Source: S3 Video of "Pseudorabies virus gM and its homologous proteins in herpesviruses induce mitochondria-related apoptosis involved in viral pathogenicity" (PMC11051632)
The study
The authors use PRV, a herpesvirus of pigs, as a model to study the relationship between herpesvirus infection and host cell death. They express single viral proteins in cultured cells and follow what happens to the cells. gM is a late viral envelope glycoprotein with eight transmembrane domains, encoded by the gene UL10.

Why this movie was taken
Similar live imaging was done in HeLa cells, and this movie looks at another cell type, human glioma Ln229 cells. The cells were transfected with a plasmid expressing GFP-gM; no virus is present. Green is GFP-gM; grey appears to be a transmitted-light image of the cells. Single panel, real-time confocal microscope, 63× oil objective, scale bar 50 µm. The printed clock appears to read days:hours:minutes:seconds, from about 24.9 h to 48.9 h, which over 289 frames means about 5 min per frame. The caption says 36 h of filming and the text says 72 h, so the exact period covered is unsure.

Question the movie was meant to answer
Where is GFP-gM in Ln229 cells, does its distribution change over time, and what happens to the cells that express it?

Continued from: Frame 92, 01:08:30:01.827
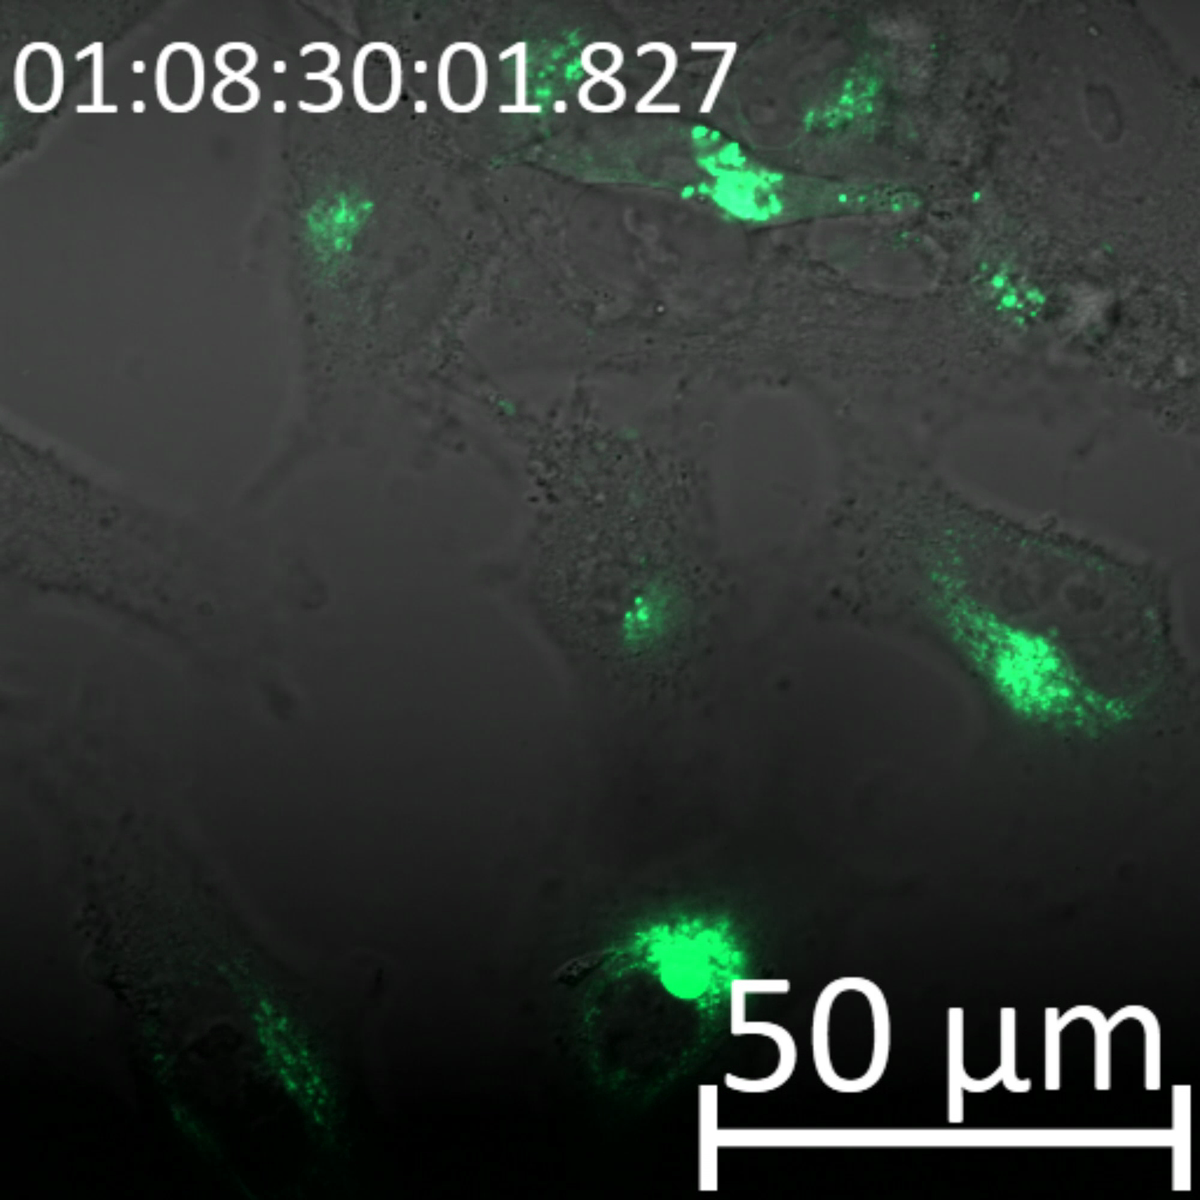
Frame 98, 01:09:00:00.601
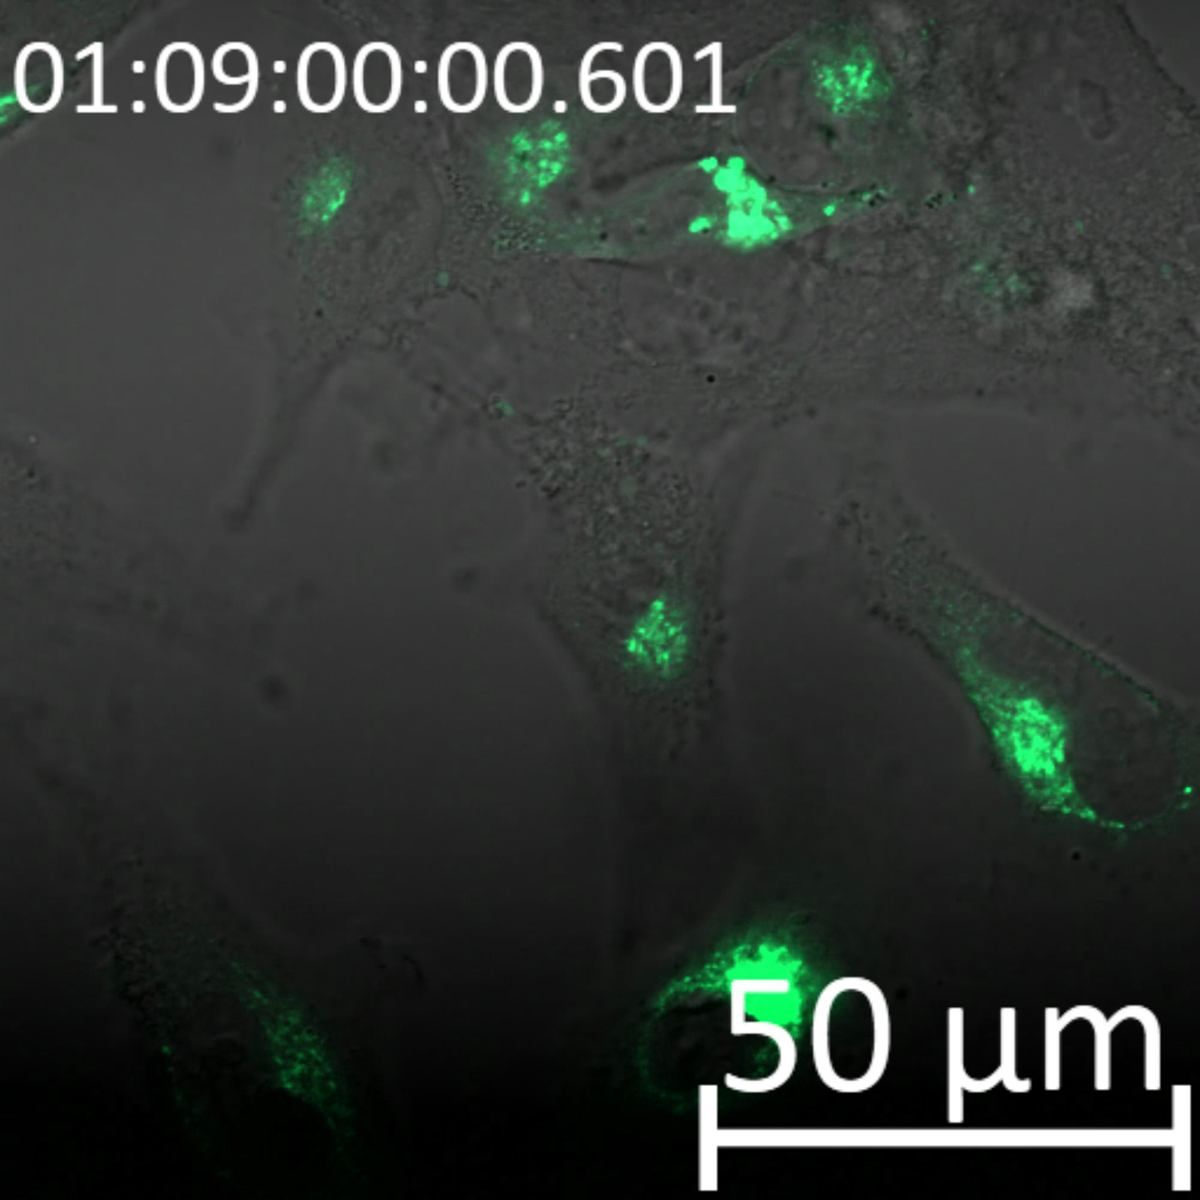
The weak-expressing daughters are keeping their gM-bearing compartments. The lower one's few puncta recover within about 15 minutes into a compact granular cluster. That is fast for new synthesis, so Golgi-like membranes dispersing and regathering, or a shift in focus, fits better than net loss of the protein. The sister draws out a thin retraction tail as the pair separates to nearly 60 µm.

The central expresser crawls and lengthens. Its cluster moves about 8 µm and draws together while staying granular, and puncta line up along the nuclear edge, perhaps on microtubules.

In the lower expresser, the dense mass travels about 8 µm with its rimmed nucleus, and the smaller body briefly shows beside it. The upper expresser's bodies stay clustered in a chain.

The attached clump's gM bodies fade within about 15 minutes. If they were engulfed, lysosomal acid could quench the GFP before the protein is degraded, but defocus is also possible. The lower-left cell remains flat, and its second gM strip fades to a few puncta, so its Golgi-like membranes are still being rearranged around the nucleus. No expresser visibly dies.

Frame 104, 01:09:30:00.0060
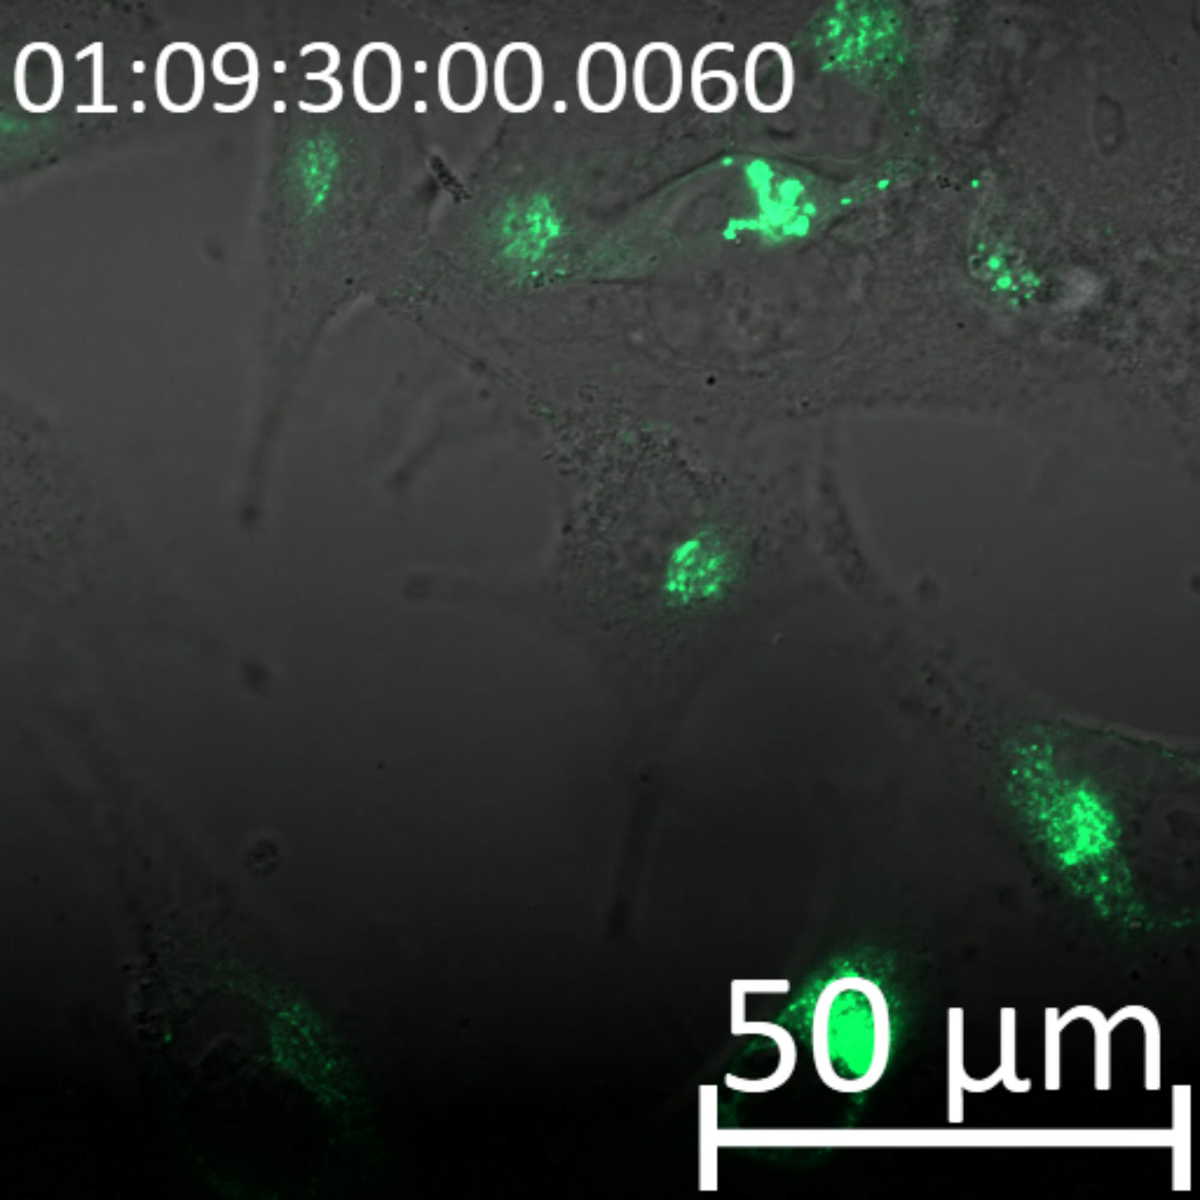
In the lower strong expresser, some GFP-gM now appears to line the walls of swollen compartments. As the cell carries its dense mass about 10 µm, small rings with dark centres appear beside it around 9:20-9:25, while the mass itself smooths into an oval. Enlarged endosomes or Golgi-derived vacuoles would look like this, favouring a membrane origin for at least the surrounding bodies; saturation still hides the core.

The central expresser crawls about 11 µm and thins its trailing process. Its cluster changes from a dense strip to a core with scattered puncta, probably vesicles dispersing on microtubules, without rounding or nuclear loss.

The lower daughter moves about 9 µm and narrows its rear into a long retraction tail, its cluster granular. Both daughters shift similarly, so their spacing stays near 58 µm.

The attached clump's gM bodies brighten again within 15 minutes, which makes defocus likelier than the lysosomal quenching suggested earlier. No expresser visibly dies.

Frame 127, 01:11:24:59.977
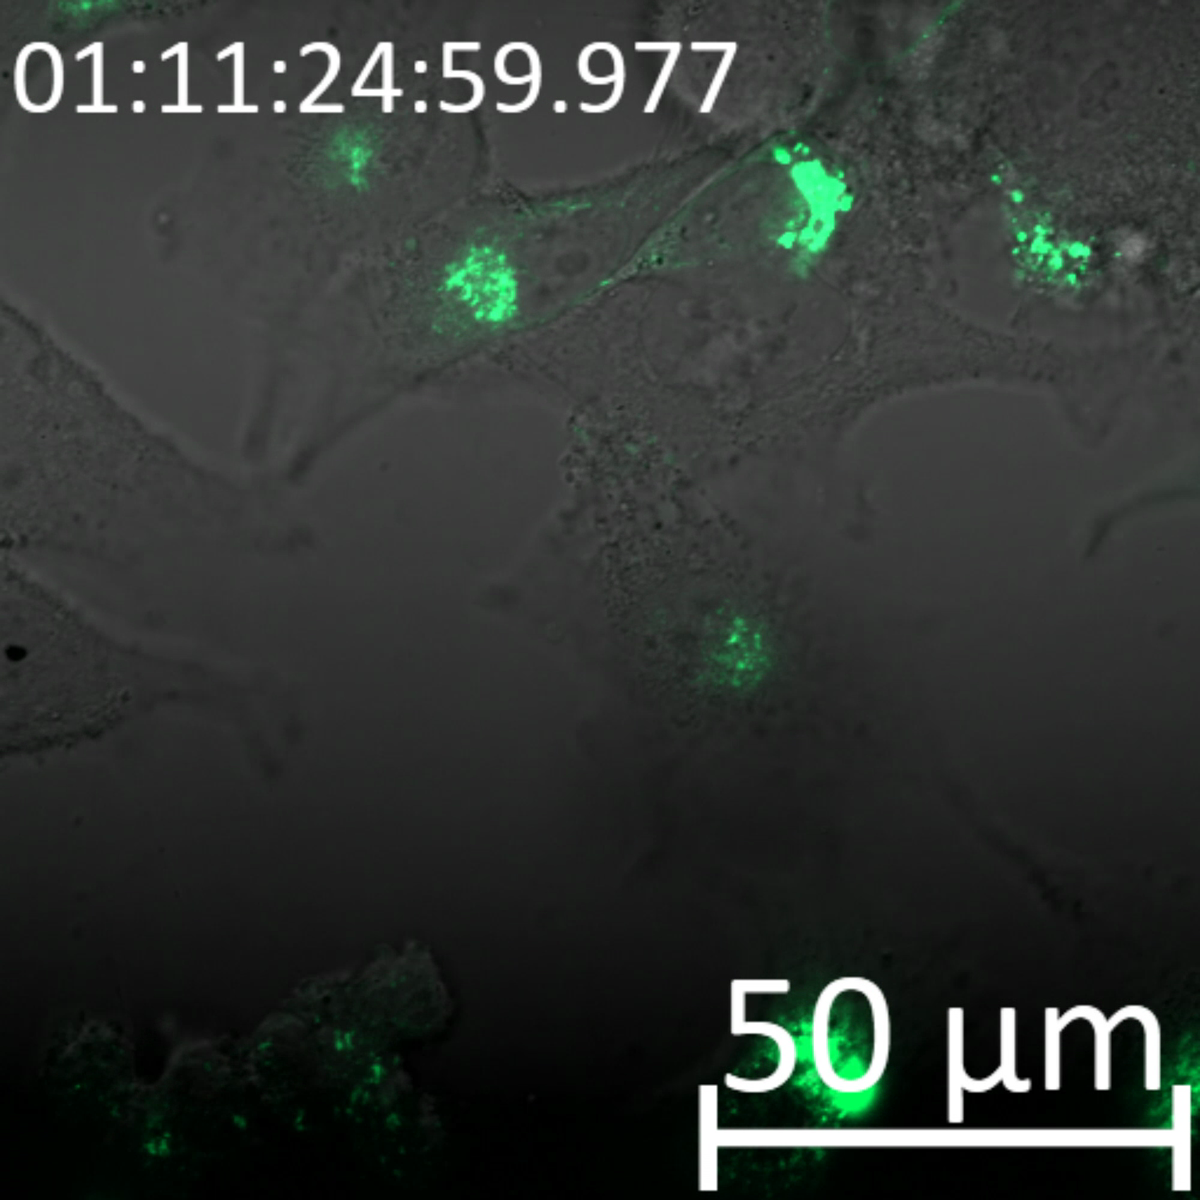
The lower-left weak expresser enters mitosis and divides. From 9:45 a second gM cluster forms at the opposite side of its nucleus, compact and bright by 10:00, as the original strip thins. Golgi membranes gathering at two separated centrosomes, as in RPE1 prophase (PMC7290758), would look like this. The cell pulls up at about 10:05 and stays smooth and round through 11:10 with gM reduced to faint, sparse signal. At 11:15 it cleaves into two profiles, which then bulge into several lobes; by 11:25 gM puncta are gathering in each half. The spindle-shaped cell took about as long and showed the same transient lobes before its daughters spread, so cytokinesis is much likelier than apoptotic blebbing; re-spreading would settle it.

The central expresser crawls to the edge of the field, where part of its bright signal remains visible, and slowly draws in a thinning tail. The lower daughter moves about 9 µm, its cluster dimmer but granular.

In the upper strong expresser, the chain of bodies packs into a crescent again, supporting reversible clustering. The lower one's smooth body sits at the edge of a granular cloud, so large bodies and small vesicles still coexist.

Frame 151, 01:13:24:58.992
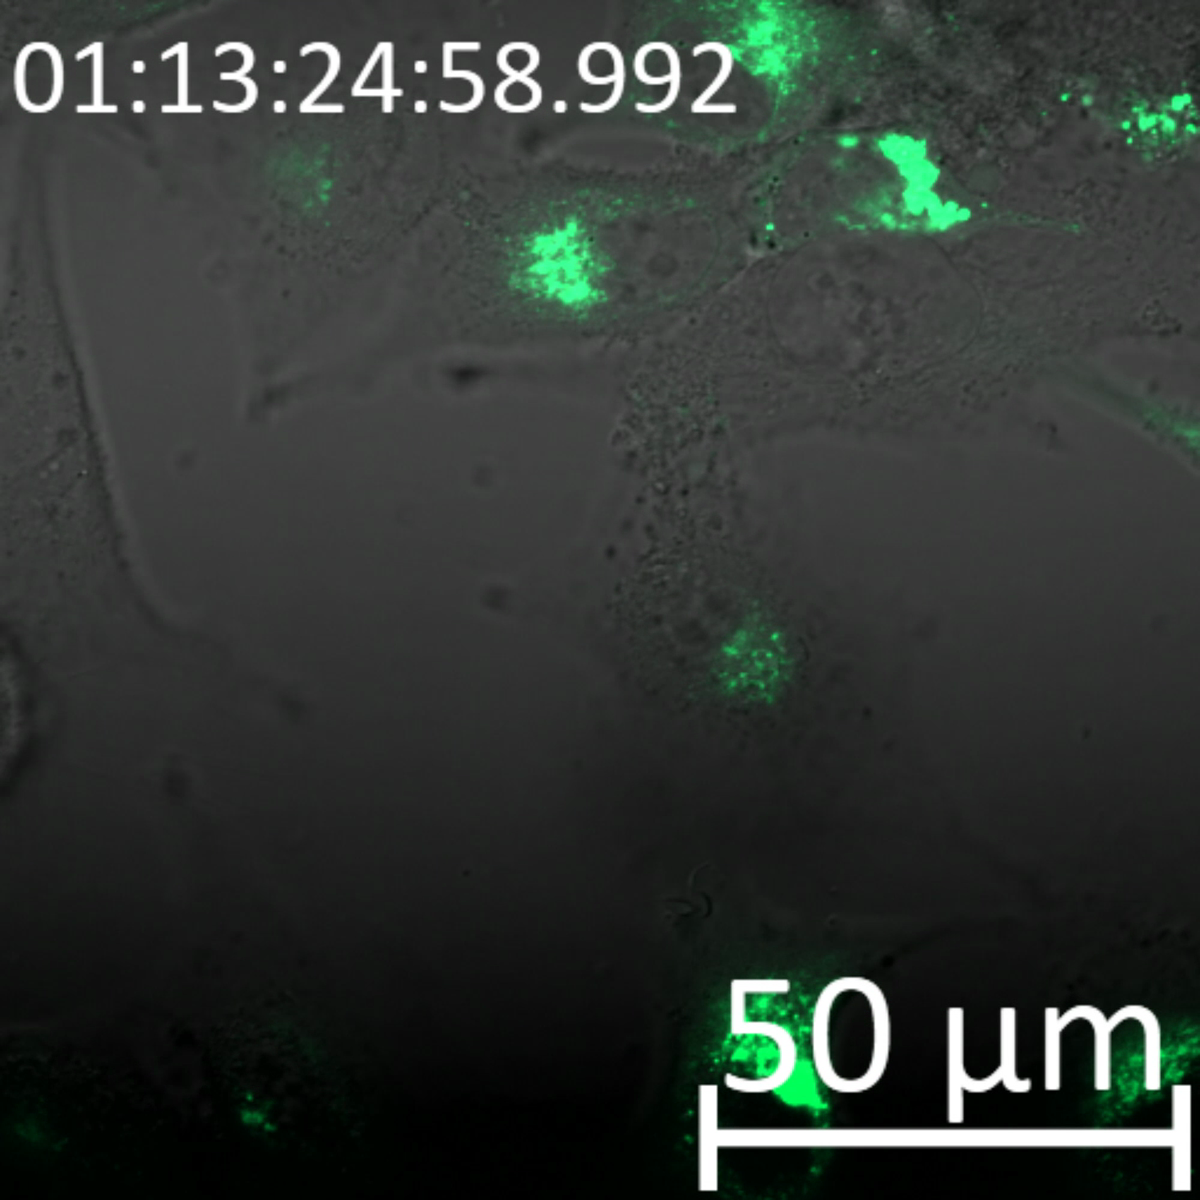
The lower-left weak expresser has completed division, so GFP-gM at low levels again permits mitosis. By 11:30 the lobes resolve into two rounded daughters, each already carrying a cluster of gM puncta. One cluster is compact by about 12:15, as expected of Golgi reassembly, and both cells lie flat and dim from about 12:45, which argues against apoptosis.

In the upper strong expresser, the crescent loosens into a stack of distinct round bodies, supporting clustered compartments over one fused mass. The cell shifts about 10 µm, draws in its puncta-bearing tail, and by 13:25 has a thin gM-lined process on the opposite side, so it may be reversing polarity. Its moderate neighbour's granular cluster grows denser and brighter after 13:00, through continued accumulation or better focus.

A further bright expresser moves in next to them between 11:50 and 13:05, with gM in a dense juxtanuclear cluster and dotted round its nucleus.

The clump's gM bodies travel roughly 17 µm as a group, so they are probably inside a migrating cell, whether engulfed or made there. The lower expresser keeps its dense body and granular cloud. No expresser visibly dies.

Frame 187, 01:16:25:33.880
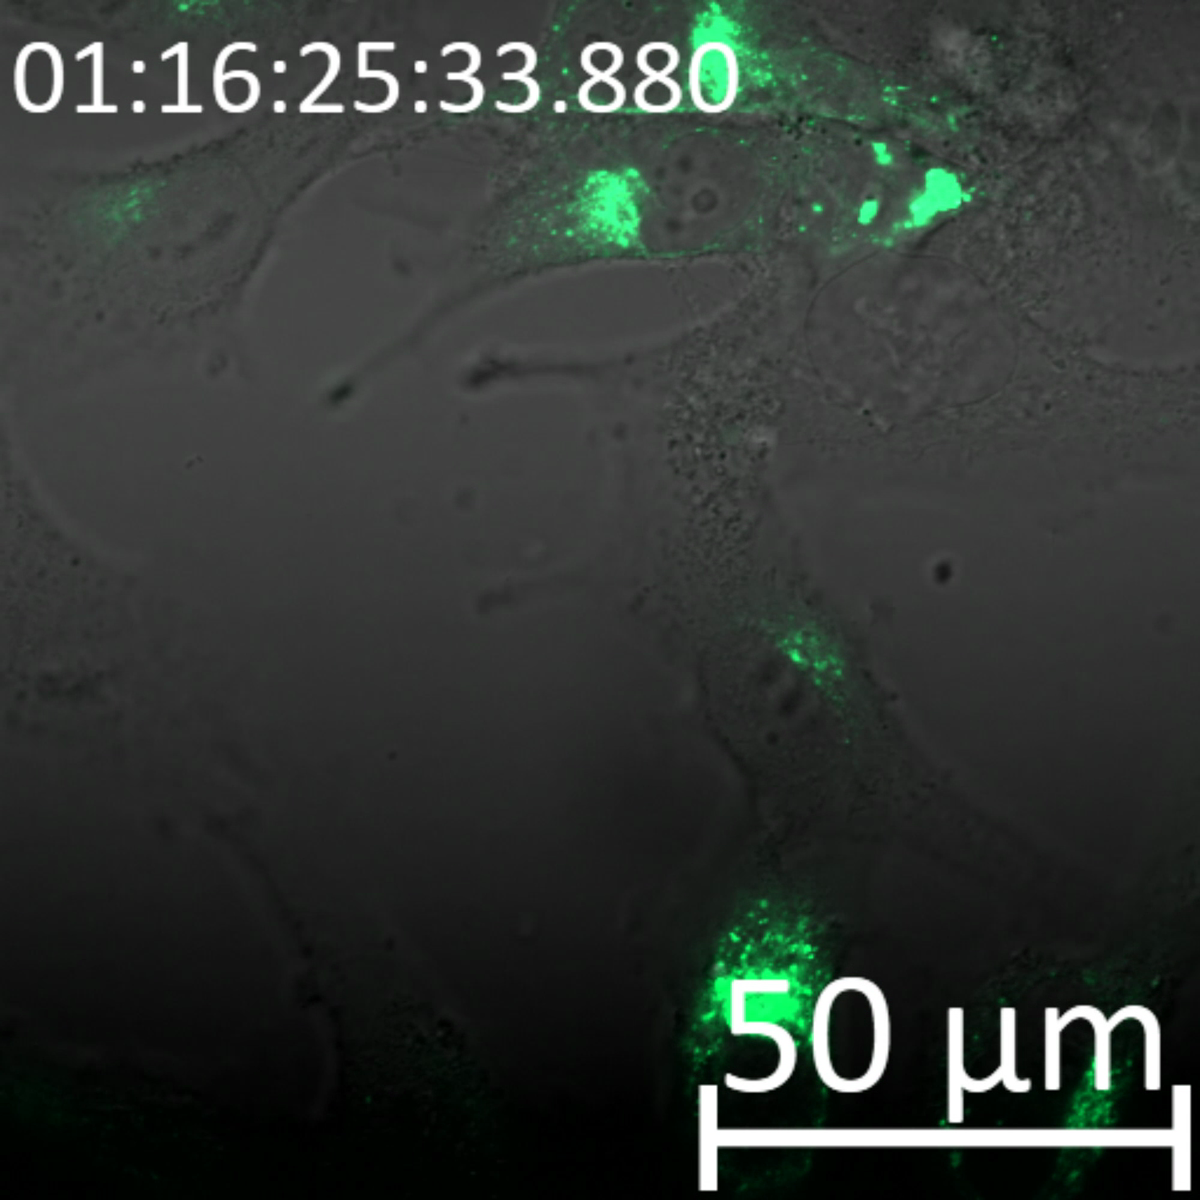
In the upper strong expresser, the large GFP-gM bodies keep rearranging around the nucleus without irreversibly merging. The stack bends into a cap around one nuclear end by about 14:55, with small bodies along the rest of its edge. By 16:25 it is a compact mass at that pole plus a few separate bodies. Clustered compartments hauled along microtubules still explain this best, although saturation could hide real fusion within the mass.

The bright expresser that moved in beside it starts to spread its gM. Its dense cluster persists, but haze and a growing number of puncta extend into a process alongside the upper expresser by 16:25, probably vesicles leaving the cell centre.

The moderate neighbour's cluster moves about 7 µm toward the upper expresser, staying granular beside a clear nucleus with nucleoli, as its rear thins into a long retraction tail. In the central weak expresser, the round cluster stretches along one side of the nucleus as the cell elongates, as Golgi membranes often do in polarised cells or later in interphase.

The lower expresser's mass advances several micrometres within the last half hour, still in its vesicle cloud. The cell with the travelling clump and the lower-left pair are no longer clearly visible, so their fates are unknown. No expresser visibly dies.

